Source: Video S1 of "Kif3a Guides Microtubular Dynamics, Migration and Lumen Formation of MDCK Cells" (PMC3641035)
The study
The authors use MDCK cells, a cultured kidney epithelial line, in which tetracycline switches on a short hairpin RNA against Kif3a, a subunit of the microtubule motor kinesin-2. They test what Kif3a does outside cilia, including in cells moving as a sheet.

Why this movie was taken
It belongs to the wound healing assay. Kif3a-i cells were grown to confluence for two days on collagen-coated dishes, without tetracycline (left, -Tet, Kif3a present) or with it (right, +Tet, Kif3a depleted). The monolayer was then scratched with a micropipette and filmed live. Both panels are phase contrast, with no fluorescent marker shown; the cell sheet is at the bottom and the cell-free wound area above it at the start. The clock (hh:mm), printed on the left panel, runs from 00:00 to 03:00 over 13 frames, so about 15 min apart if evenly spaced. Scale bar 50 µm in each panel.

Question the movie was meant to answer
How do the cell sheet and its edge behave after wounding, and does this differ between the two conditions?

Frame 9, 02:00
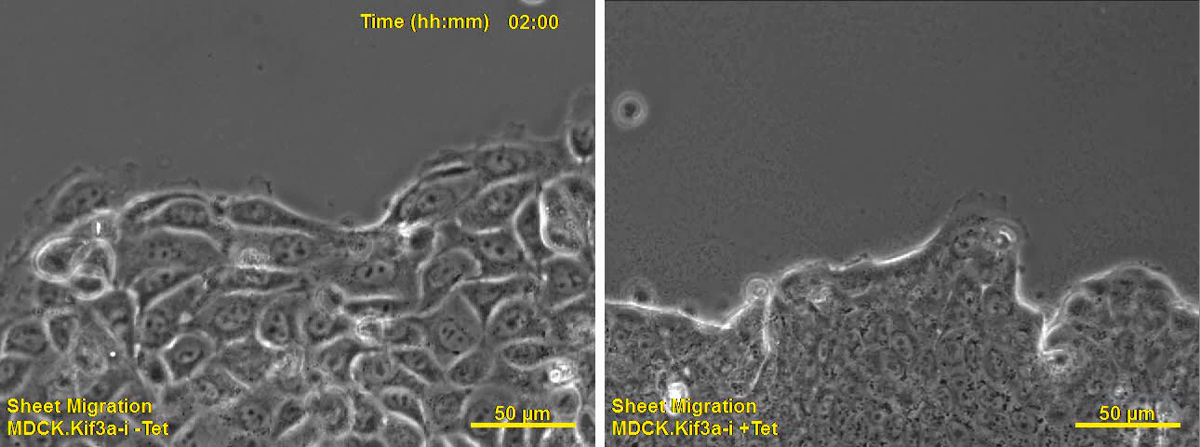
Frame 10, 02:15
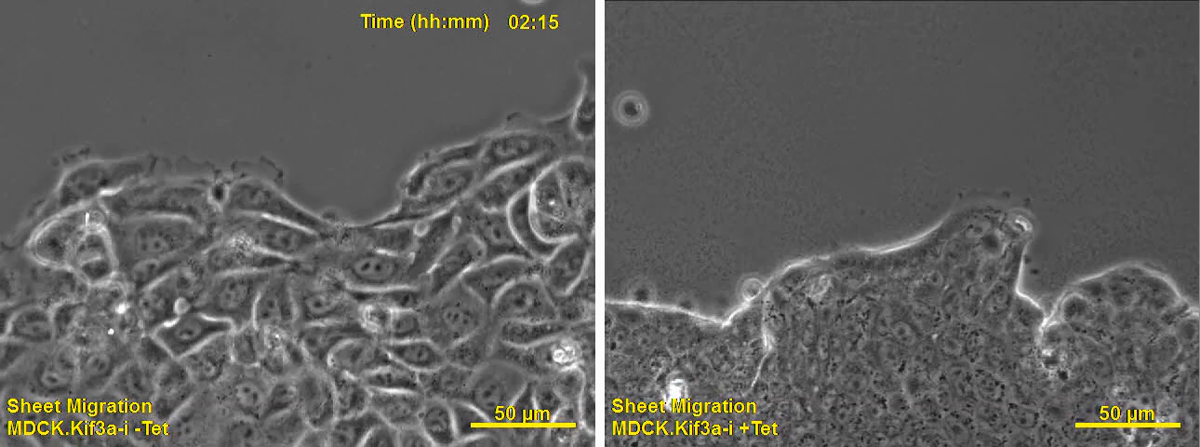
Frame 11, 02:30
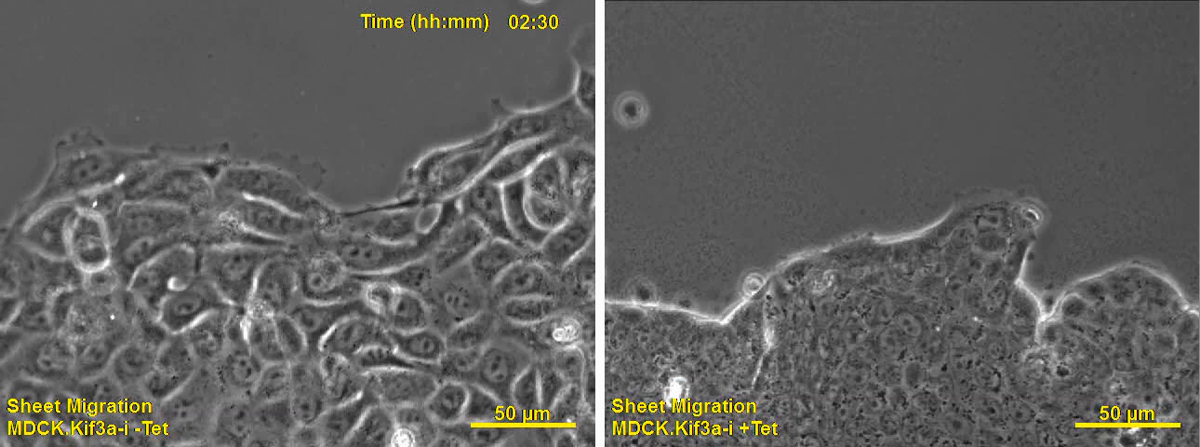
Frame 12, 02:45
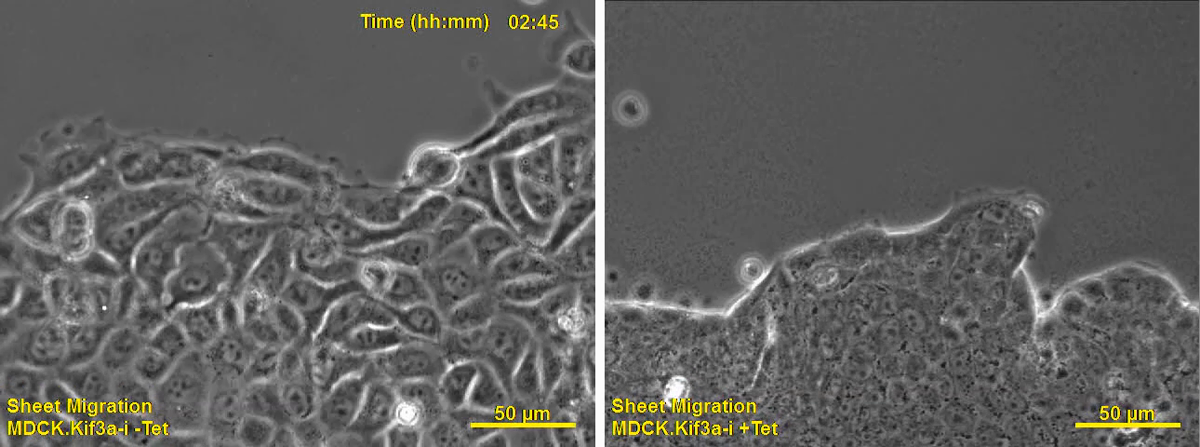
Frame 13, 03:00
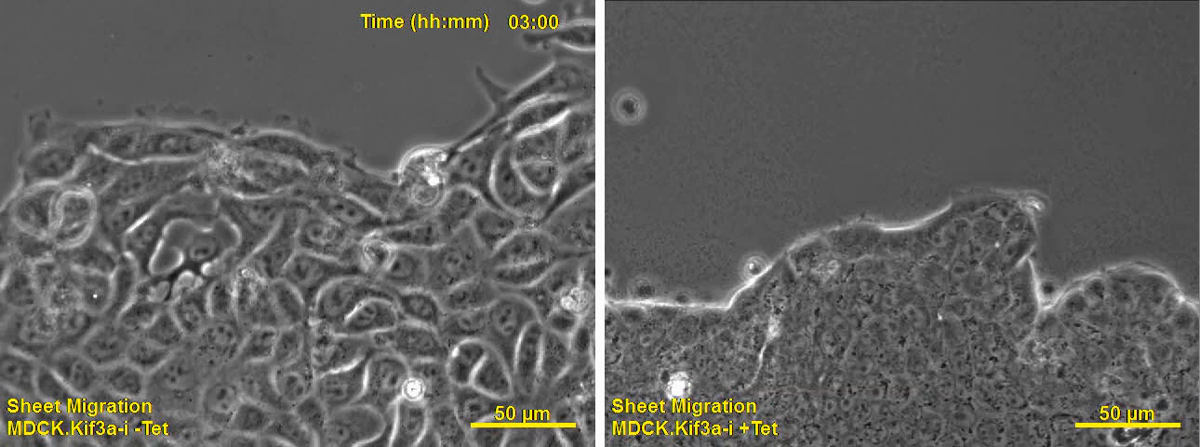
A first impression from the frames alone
One follower fans out smooth lobes and outruns its neighbours deep inside the sheet. Seen: the follower spreads a smooth scalloped apron about 30 µm wide at 02:45. By 03:00 pale lobes span about 45 µm, its nucleus has moved about 15 µm against about 8 µm for deeper nuclei, and dark strands and bright blebs lie at its rear. Known: followers in MDCK sheets can extend cryptic lamellipodia beneath the cells ahead. Inference: a burst of leader-like crawling inside the sheet, perhaps after a rear contact gives way and the cell repolarises, so traction may not come only from the margin. The smooth, bright-edged lobes also fit a fluid blister or a local hole in the sheet being resealed, which would be a different phenomenon.

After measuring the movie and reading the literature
A follower cell fans out inside the sheet
One kidney cell several rows behind a wound edge spread a smooth fan and then bright-edged lobes in the last half hour of the film, moving moderately faster than most cells around it but without a sudden burst, and at least two other cells in the same sheet made plain smooth fans.

The tests that would decide what this is (z-sections, membrane or actin labels, traction, later frames) cannot be run here. What follows concerns one cell, two frames.

When a sheet of kidney cells is wounded, cells at the margin lead, but those behind also crawl. The reader picked out a control follower that seemed to burst forward with smooth lobes.

The shape change is real. In frame 12 the cell shows a scalloped, organelle-poor apron about 34 µm wide around and ahead of its nucleus. In frame 13 it has bright-rimmed smooth lobes spanning about 46 µm, with dark bands and refractile blebs behind. No frame is duplicated or spliced.

It does outrun most of its surroundings. Its nucleus moved 14.5 µm in the last interval, against median patch motion of 9.9 µm ahead, 8.7 beside and 8.2 behind; 1-5% of patches exceeded 13 µm. I had first thought otherwise, from two flanking cells that by less certain tracking moved about 13-15 µm. But there is no burst: its steps rose gradually from 11.2 to 14.5 µm over the last four intervals.

The plain apron is not unusual. A low-texture detector and inspection find smooth fans in at least two other interior cells, in frames 1-4 and 10-11. I did not count all followers, so I give no rate. The Kif3a-depleted panel shows almost none, but its cells are far denser, so I draw no conclusion about Kif3a.

The last frame differs. Its lobes are darker than bare substrate (75-80 against 88.8) and darken toward a strong rim; margin lamellae match the substrate and have no rim. That argues against an open gap and also against a simple flat lamellipodium. Thickened, folded or bleb-like lobes fit better, by inference, since phase halos mislead. The cell was rounded and bright-rimmed in frames 5-7, so blebbing or early extrusion is a serious rival.

My best reading is a follower advancing on a broad lamella, then contracting or folding it (about 60%), against blebbing or extrusion (25%), blister or hole (10%) and overlap (5%). Rear-contact loss as trigger is not supported: the rear bands become conspicuous after the apron.

The passages and figures I saw in the source paper do not mention it. Follower lamellipodia in MDCK sheets are established, and traction 2-6 layers behind the margin has been measured. The other movies show no sheet interior. This is another case of a known behaviour, with one unexplained final frame.

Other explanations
1) Blebbing, early extrusion or death of a poorly attached cell, about 25%. For: the cell was rounded and bright-rimmed in frames 5-7, a small bright body lay at its front in frames 9-11, frame 13 has smooth rimmed lobes and rear blebs. Against: nucleus still intact, cell spread in frame 12, no shrinkage. No outcome is filmed. 
2) Fluid blister or hole in the sheet being resealed, about 10%. For: smooth convex bright-edged lobes. Against: lobes 75-80 against 88.8 for bare substrate, where a gap ringed by halos should be equal or brighter; nucleus lies among the lobes. Halo and shade-off prevent a firm exclusion. 
3) Cell crawling over or under neighbours, about 5%; not testable without z. 
4) Splice, compression or focus artefact, below 2%: neighbours are sharp and continuous.

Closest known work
Nearest opened: PMC8784505 (opened): cryptic lamellipodia in collectively migrating MDCK cells, seen with mosaic labels, on laminin and collagen-I. Same cell line and class of protrusion; differs in labels and in studying JAM-A.
PMC8265563 (opened), review: followers are actively migratory and make cryptic lamellipodia; cites Farooqui and Fenteany 2005, 'Multiple rows of cells behind an epithelial wound edge extend cryptic lamellipodia' (original not opened).
PMC6110746 (opened): traction raised 2-6 layers behind prospective MDCK leaders, so the proposed implication is already shown, with force data.
PMC7810754 (opened): basal lamellipodia in neighbours of extruding apoptotic MDCK cells; bears on the extrusion rival.
Left as new: only the lobed bright-rimmed state of one cell in one frame, which I did not see described in the passages read.

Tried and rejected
Sudden burst: rejected, speed rises gradually. My own first reading that it did not outrun neighbours: dropped after dense tracking put it above 95-99% of surrounding patches at a 13 µm threshold in the last interval; only two flanking cells, less reliably tracked, come close. Uniqueness of the plain apron: rejected. Open hole: disfavoured by intensity. A Kif3a effect on interior fans: not claimed, one field per condition and density confounded. Splice: rejected.

